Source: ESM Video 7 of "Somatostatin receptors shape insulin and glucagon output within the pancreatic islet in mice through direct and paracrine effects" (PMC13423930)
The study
The authors image cAMP and calcium in mouse alpha and beta cells, in intact islets or dissociated cultures, to study how somatostatin (SST) acts through the receptors SSTR2 and SSTR3.

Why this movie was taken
Islets from Ucn3-Cre x lsl-CAMPER mice were dissociated, so that beta cells could be studied physically separated from alpha cells. Left: beta cells carrying the FRET cAMP sensor CAMPER, shown as pseudo-coloured cell masks (white, low cAMP; red, high cAMP). Right: the same culture transduced with adenovirus for the red calcium sensor jRGECO1a, shown in magenta (brighter when calcium is higher). Cells are perfused with 5.5 mM glucose, then 11 mM glucose from 10 min; 100 nM GIP is added at 30 min for 70 min, with 100 nM SST for 50 min of the recording. SSTR2 and SSTR3 antagonists are tested during SST. Labels show the current solution; the last frame shows 5.5 mM glucose with 1 µM forskolin. The printed clock runs 0 to 130 min; no scale bar is visible in the first and last frames.

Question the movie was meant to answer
How do cAMP and calcium in dissociated beta cells behave during each treatment, including SST with or without each receptor antagonist?

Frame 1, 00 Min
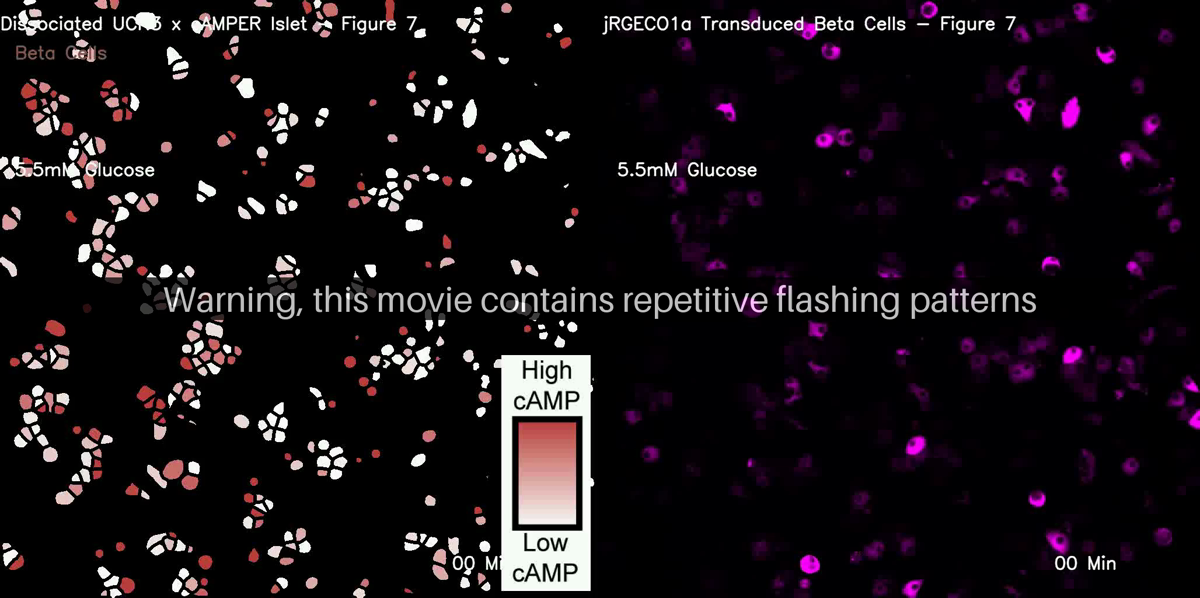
These are mouse beta cells freed from their islets, so alpha-cell glucagon and delta-cell somatostatin reach them far less than in intact tissue. Beta cells normally metabolise glucose to ATP, which closes KATP channels, depolarises the membrane and opens voltage-gated calcium channels to trigger insulin release. cAMP, made by adenylyl cyclase, amplifies that release. GIP raises cAMP through a Gs-coupled receptor, while SST receptors act through Gi to inhibit the cyclase and can also hyperpolarise the cell through potassium channels. The experiment asks whether SST acts on beta cells directly, and which of SSTR2 and SSTR3 lowers cAMP, calcium or both.

At 5.5 mM glucose, below the usual mouse beta-cell threshold of roughly 7 mM, the cells should be mostly quiet. CAMPER reads low cAMP in many cells, but others, sometimes in the same cluster, already read high, so baseline cAMP differs from cell to cell. Many cells still touch in small rosettes, so some may remain coupled by gap junctions. jRGECO1a fills the cytoplasm around dark nuclei; most cells are dim and a few bright. Those few may have high calcium or simply carry more sensor, since viral expression varies and one frame cannot separate the two.

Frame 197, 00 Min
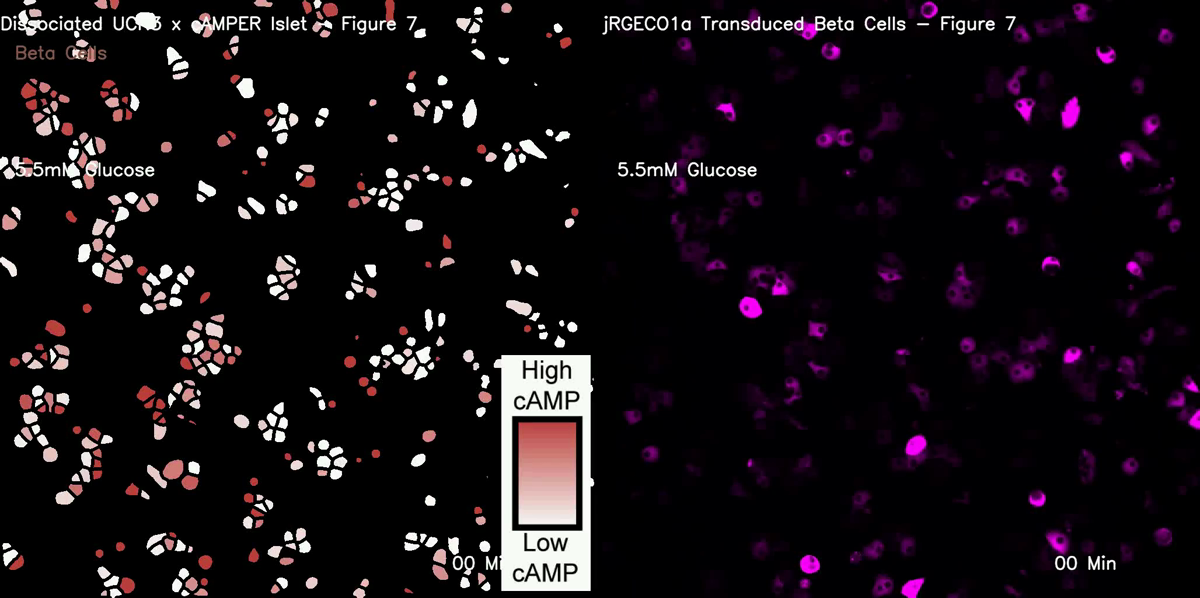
The beta cells remain at rest in 5.5 mM glucose, within the first minute on the clock. CAMPER shows no clear change in cAMP: low- and high-reading cells keep their levels, so the differences between cells persist across this short interval. The strongly fluorescent cell and small cluster that now appear mid-field were hidden by the warning banner, so they are not new calcium responses.

One small calcium change looks real. In a touching pair, one cell's jRGECO1a signal falls while its partner stays about the same. Sensor content cannot drop that fast, so this cell was probably ending a brief calcium rise, perhaps from spontaneous electrical activity below the usual glucose threshold. The partner's steadiness hints at weak coupling, though two frames cannot establish that. Most other bright cells hold steady, which fits either high sensor expression or sustained calcium.

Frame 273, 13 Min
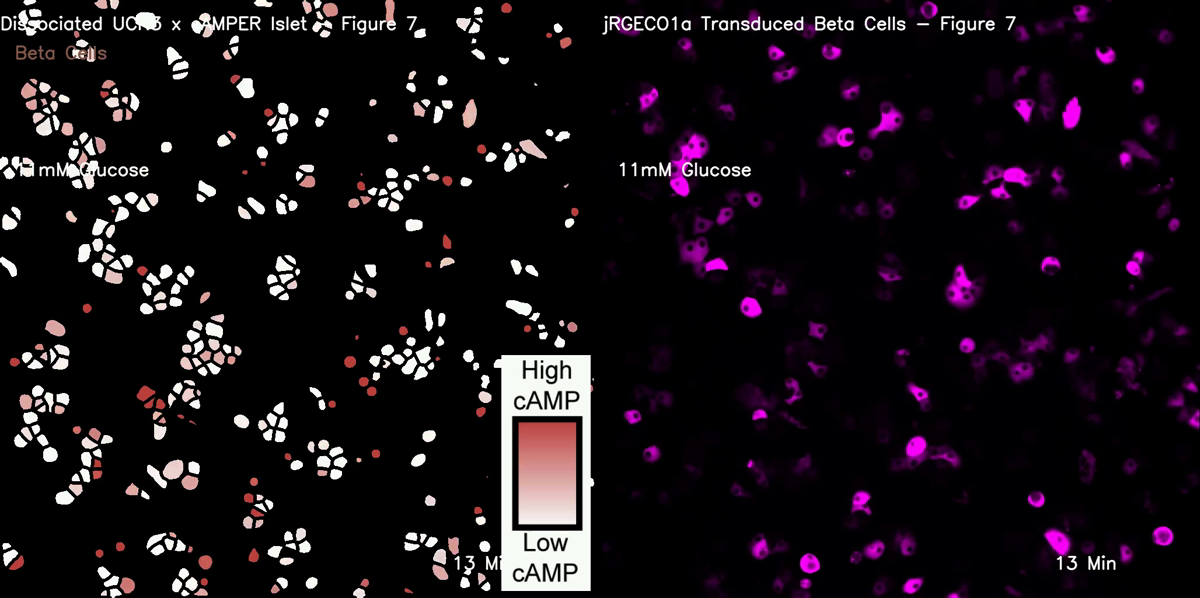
The beta cells are becoming more active about three minutes after the step to 11 mM glucose, with more of them showing high calcium at once. Glucose metabolism is probably closing KATP channels and admitting calcium. At 5.5 mM glucose the population was mostly quiet at any one moment, with about a fifth of the responsive cells high, but some four in ten fired at least once: jRGECO1a brightened in one small cluster near 4 min and had dimmed by 6 min, while other groups fired at different times. The share of high cells stayed near that level until about 12 min and then began to climb, which points to glucose over spontaneous firing. Touching cells often rise together while separate clusters do not, so coupling, probably through gap junctions, survives locally despite the earlier pair.

CAMPER shows cAMP drifting down in many cells. The fall began before the glucose step, so 11 mM glucose did not start it; settling under perfusion or sensor drift is likelier. Scattered small cells stay high, and one elongated cell rises to a peak near 11 min, then partly falls. Calcium and cAMP are thus not moving together across the population.

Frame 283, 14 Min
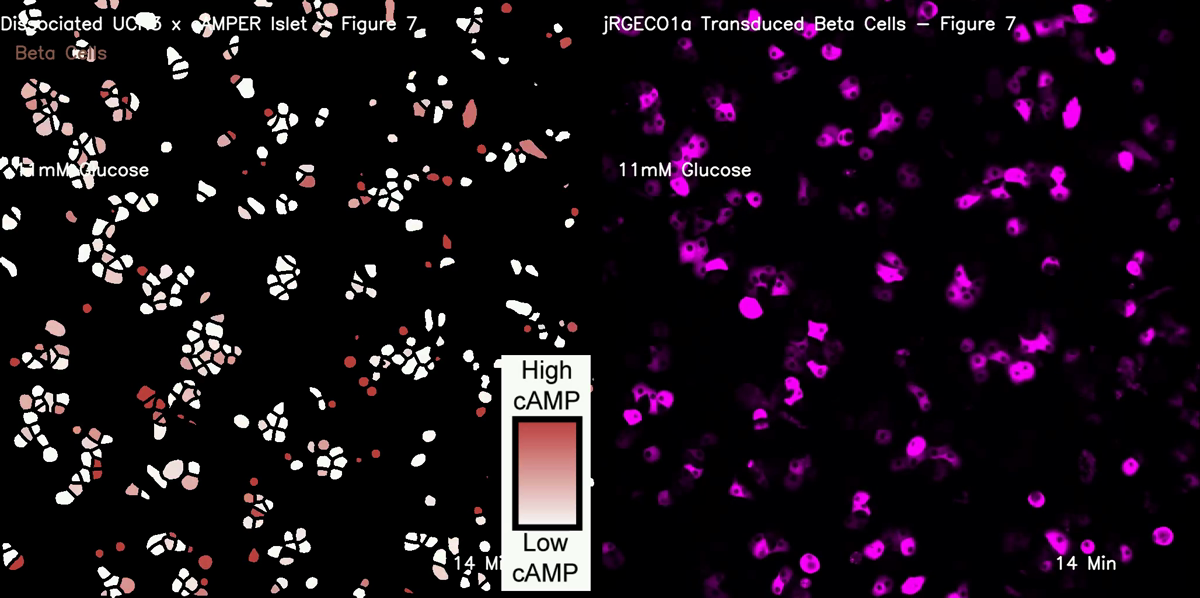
The beta cells are now being recruited in quick succession by 11 mM glucose. Within about a minute jRGECO1a brightens in many previously dim cells, one group after another, and most stay bright. This broad, largely sustained rise strengthens the case for a glucose response over spontaneous firing. Separate groups probably reach KATP closure and the firing threshold at different times because they differ in metabolism and channel activity. Some touching cells rise together, but others in the same cluster lag or stay dim, so coupling is only partial. A few cells dim meanwhile, so activity is not uniformly sustained.

CAMPER stays low in most cells, including a compact rosette near mid-field whose calcium rises sharply. Calcium entry is therefore not producing a detectable cAMP rise there. The elongated cell noted earlier rises again, and a nearby elongated cell follows. Their cAMP may fluctuate locally, though focus or shape changes could also affect the FRET reading.

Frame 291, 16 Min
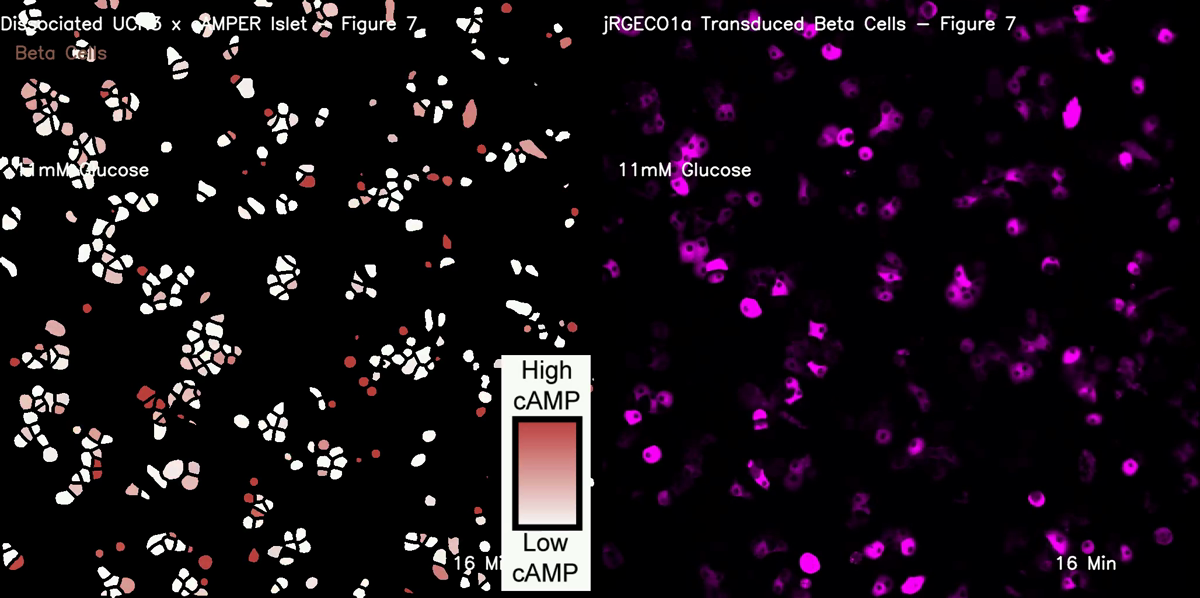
Many beta cells are now coming down from the calcium rise that followed the glucose step. Over one to two minutes jRGECO1a fades steadily in a chain of touching cells and in a cluster near it, while the compact rosette keeps most of its signal. A cell beside the fading cluster brightens and stays bright, and a few others are also newly active, so a general loss of focus or bleaching is unlikely. The earlier description of the rise as largely sustained was premature: for many cells it was a pulse.

In beta cells generally, a first large calcium rise often gives way to oscillations as calcium is pumped into the ER or out of the cell and potassium channels repolarise the membrane; that probably explains the fall, with glucose still at 11 mM. Shared decline within groups again fits local coupling.

CAMPER stays broadly unchanged, so cAMP is not detectably following the calcium fall. One elongated cell reads higher, then quickly returns, which favours measurement fluctuation over local signalling.

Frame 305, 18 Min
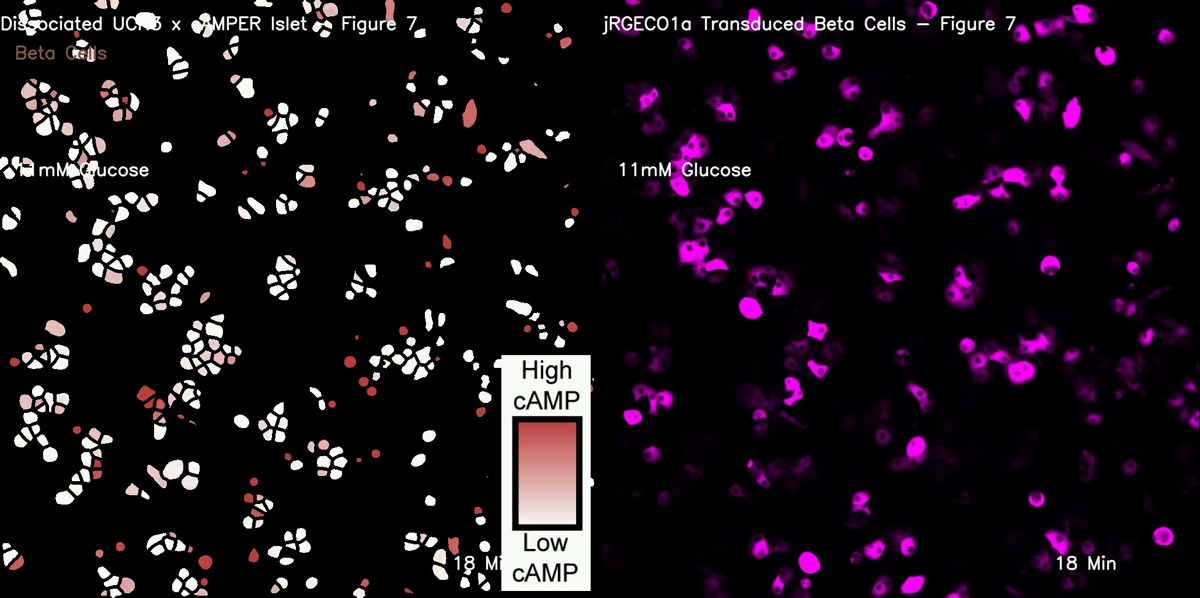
The beta cells fire a second, nearly population-wide wave of calcium with glucose still at 11 mM. jRGECO1a keeps falling in many cells until about 17 min, when roughly a third of the responsive cells are high, then climbs within little more than a minute until almost three quarters are high, close to the first response. Some cells that had dimmed recover, and a nearby trio and an elongated chain brighten from a low level. Dimming and recovery within the same cells supports the oscillations proposed earlier and argues against bleaching. Each rise probably reflects renewed depolarisation and opening of voltage-gated calcium channels as potassium conductance falls again. Separate groups cannot signal electrically to each other, so this shared timing probably comes from the glucose step having started all of them together.

The alignment is not complete. The compact rosette dips little, while other cells dim as their neighbours fire. In one touching pair, the brighter cell fades as its partner rises, so contact does not guarantee synchrony.

CAMPER shows no matching cAMP wave: reactivated groups stay low. The elongated cell with fluctuating cAMP reads higher again, but then slips back slightly without a clear calcium change, so it remains uninterpretable.

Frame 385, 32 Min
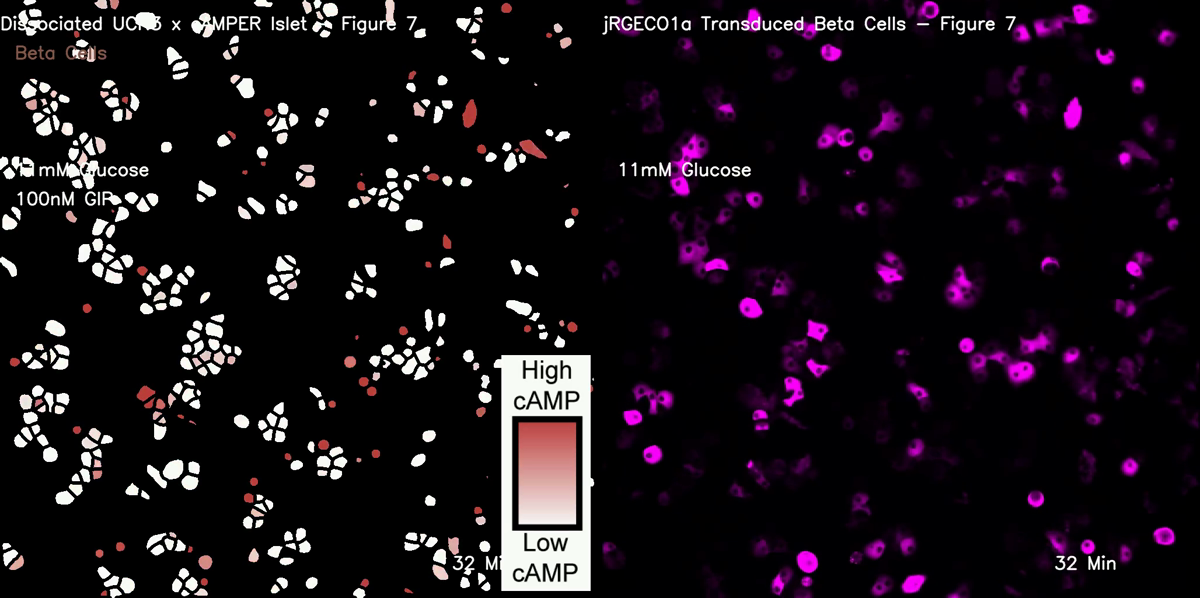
The beta cells have settled into repeated calcium oscillations at 11 mM glucose. After the two shared waves the groups drift out of step, so about half of the responsive cells are high at any moment while each keeps pulsing. One cluster alternates between bright and dim jRGECO1a several times, its cells largely in step. A nearby chain follows a different schedule, high near 25 and 30 min and dim by 32 min. A four-cornered cell and its neighbour pulse together about every 3.3 min, while the compact rosette stays fairly steady. These repeated recoveries confirm that the dimming is physiological, probably reflecting cycles of membrane potential driven by KATP and calcium-dependent feedback. Separate groups keep their own rhythms, as expected without islet-wide coupling.

GIP is labelled as on from 30 min beside the cAMP cells, but CAMPER shows no population-wide cAMP rise. Most cells remain near the bottom of the scale, and several faintly elevated ones have drifted lower. GIP has probably not yet reached the cells in force, though a small rise could be lost at the scale's floor. One elongated cell has read at the top since about 20 min, and another fluctuates at a middling level; both rose before GIP, so neither is a response.

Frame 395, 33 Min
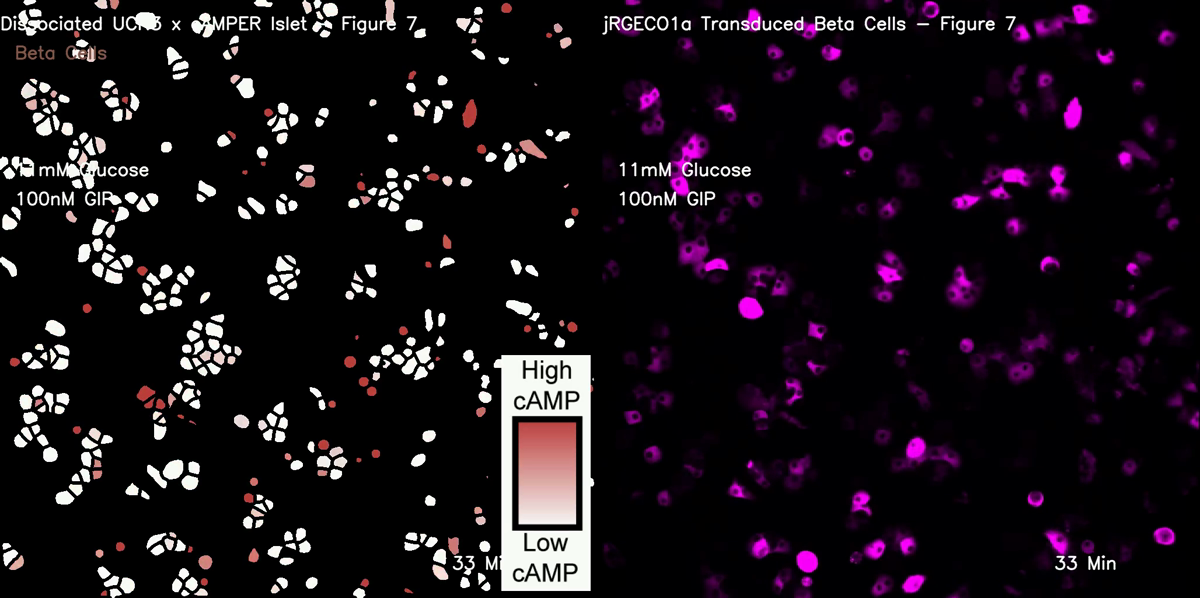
The beta cells are still trading calcium activity between local groups, and GIP has not yet imposed a shared response. jRGECO1a fades together in one cluster, and the four-cornered cell and its neighbours also dim, ending the pulse seen at 32 min. Meanwhile an oval cell and its dim neighbours brighten in well under a minute, faster than the other groups fade. That asymmetry fits rapid opening of voltage-gated calcium channels, followed by slower pumping and extrusion.

In one chain, cells at the two ends brighten before one between them, so the activity is not a simple wave from one starter cell. Partial coupling or separate firing could explain this.

CAMPER remains low in most cells, and the population level has not moved. A few cells, including some in one small rosette, read slightly higher while others, such as one of the fluctuating elongated cells, read lower; changes of this size were as common before GIP. GIP may amplify calcium oscillations in beta cells, but rises and falls here occur side by side, as they did before GIP.

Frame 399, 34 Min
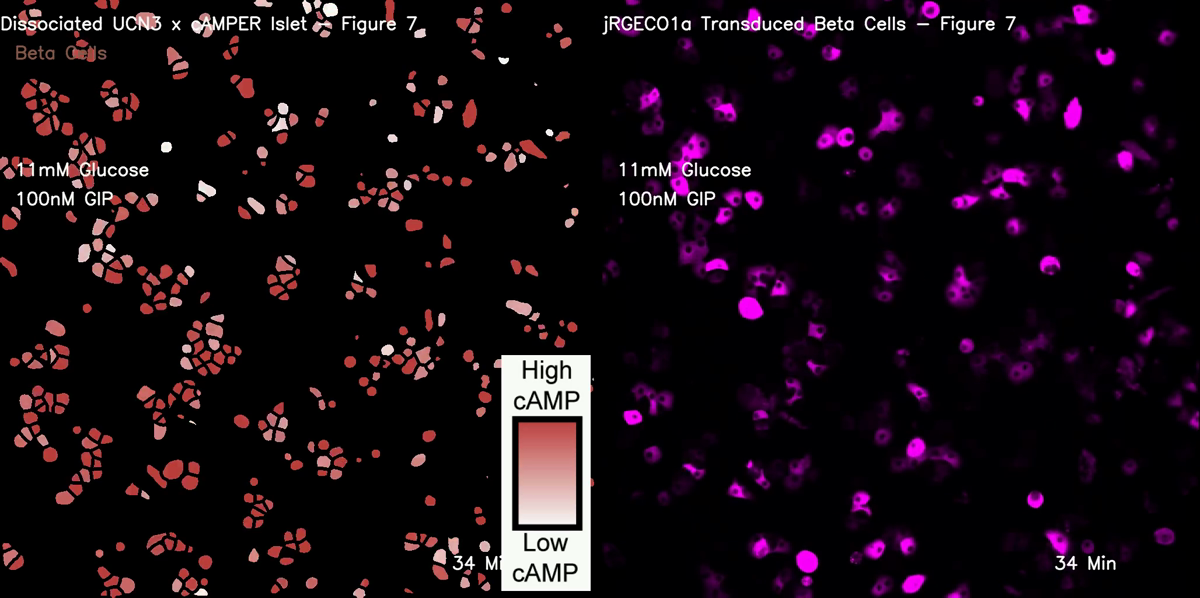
The beta cells now respond to GIP as a population. Within about 40 seconds CAMPER goes from low to high in nearly every cluster, passing through a modest, widespread rise that shows an onset shared by touching and separate cells. GIP is probably activating Gs-coupled GIP receptors and adenylyl cyclase in each cell, with the lag after 30 min reflecting its delivery. A few cells stay low, perhaps because of fewer receptors, poor health or slower onset.

The cAMP rise does not need a calcium rise. In the rosette where jRGECO1a has been fading, calcium falls further while CAMPER climbs. Elsewhere calcium remains patchy: several cells and a pair brighten, some strongly, while another pair dims. Brightening now seems to outnumber dimming, so cAMP acting through PKA or Epac2 may be promoting calcium activity, but similar local bursts occurred before GIP.

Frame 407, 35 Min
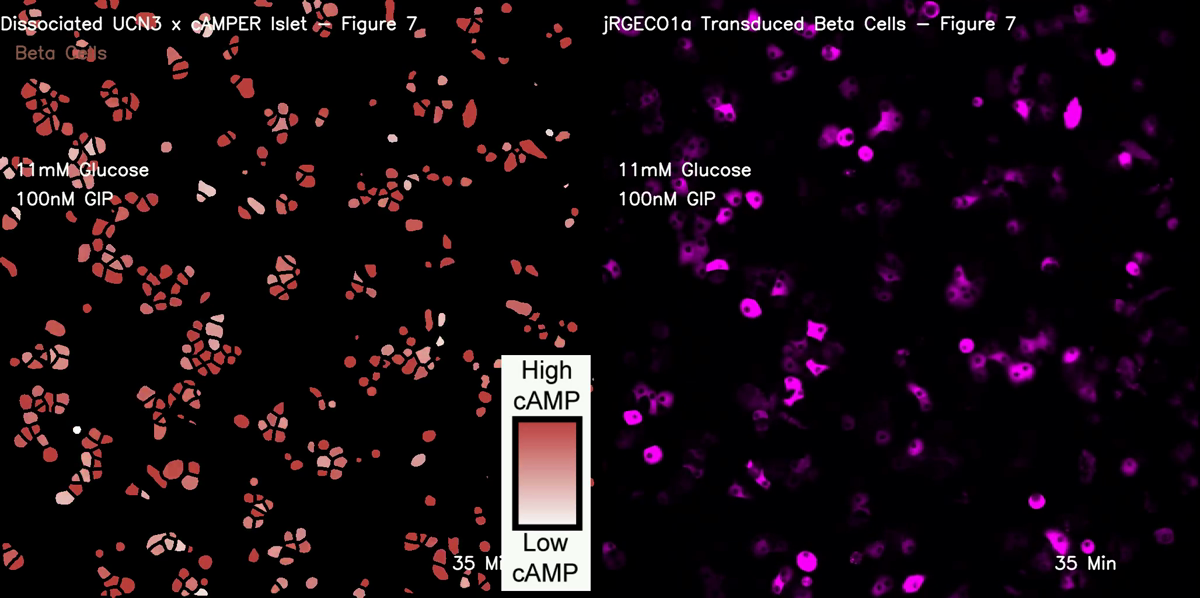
GIP now holds cAMP high across the beta cells, and most of the laggards have joined in. CAMPER climbs in the pale cells of a rosette and a larger cluster that still read low at 34 min, so slower onset explains many of them better than missing receptors. A few isolated cells stay low. Elsewhere the signal is near the top of the scale, which could hide further rises.

Calcium does not settle into a matching plateau. jRGECO1a fades in several groups that were bright, including a chain whose cells dim together, while other groups fire. A four-cornered cell and its neighbour brighten first, and a curved cell beside them follows within tens of seconds. In another cluster, a strong rise in one cell precedes rises in those nearby. That order fits partial coupling or a shared local signal, though independent firing remains possible. Dimming is now as prominent as brightening, so the earlier hint of a GIP calcium boost is weakened.

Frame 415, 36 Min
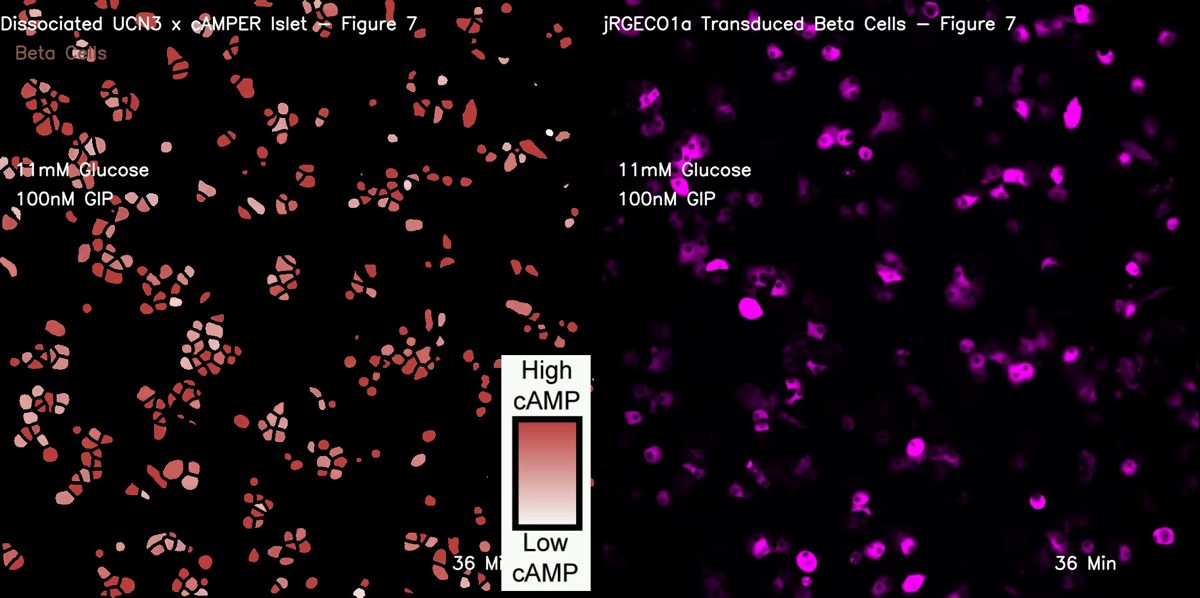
GIP still holds cAMP high in most beta cells, while calcium keeps cycling from group to group. CAMPER has slipped somewhat in several clusters but changes little in others. One cluster goes pale while its calcium falls, but others fluctuate without a consistent match. Local cyclase and phosphodiesterase balance may be shifting, though sensor noise could contribute.

Calcium pulses now show distinct durations. The four-cornered cell and its neighbour, which fired first, fade steadily; the curved cell that joined later stays bright longest, then also fades. This ordered rise and fall supports partial coupling, though similar independent pulses would look alike. A nearby trio dims together in well under a minute. Elsewhere two cells flash, dim, then fire again with neighbours, so some pulses are much shorter than the oscillations seen earlier. A previously dim rosette brightens abruptly, probably as voltage-gated channels open. With cAMP already high throughout, calcium timing appears to be set mainly by local excitability.

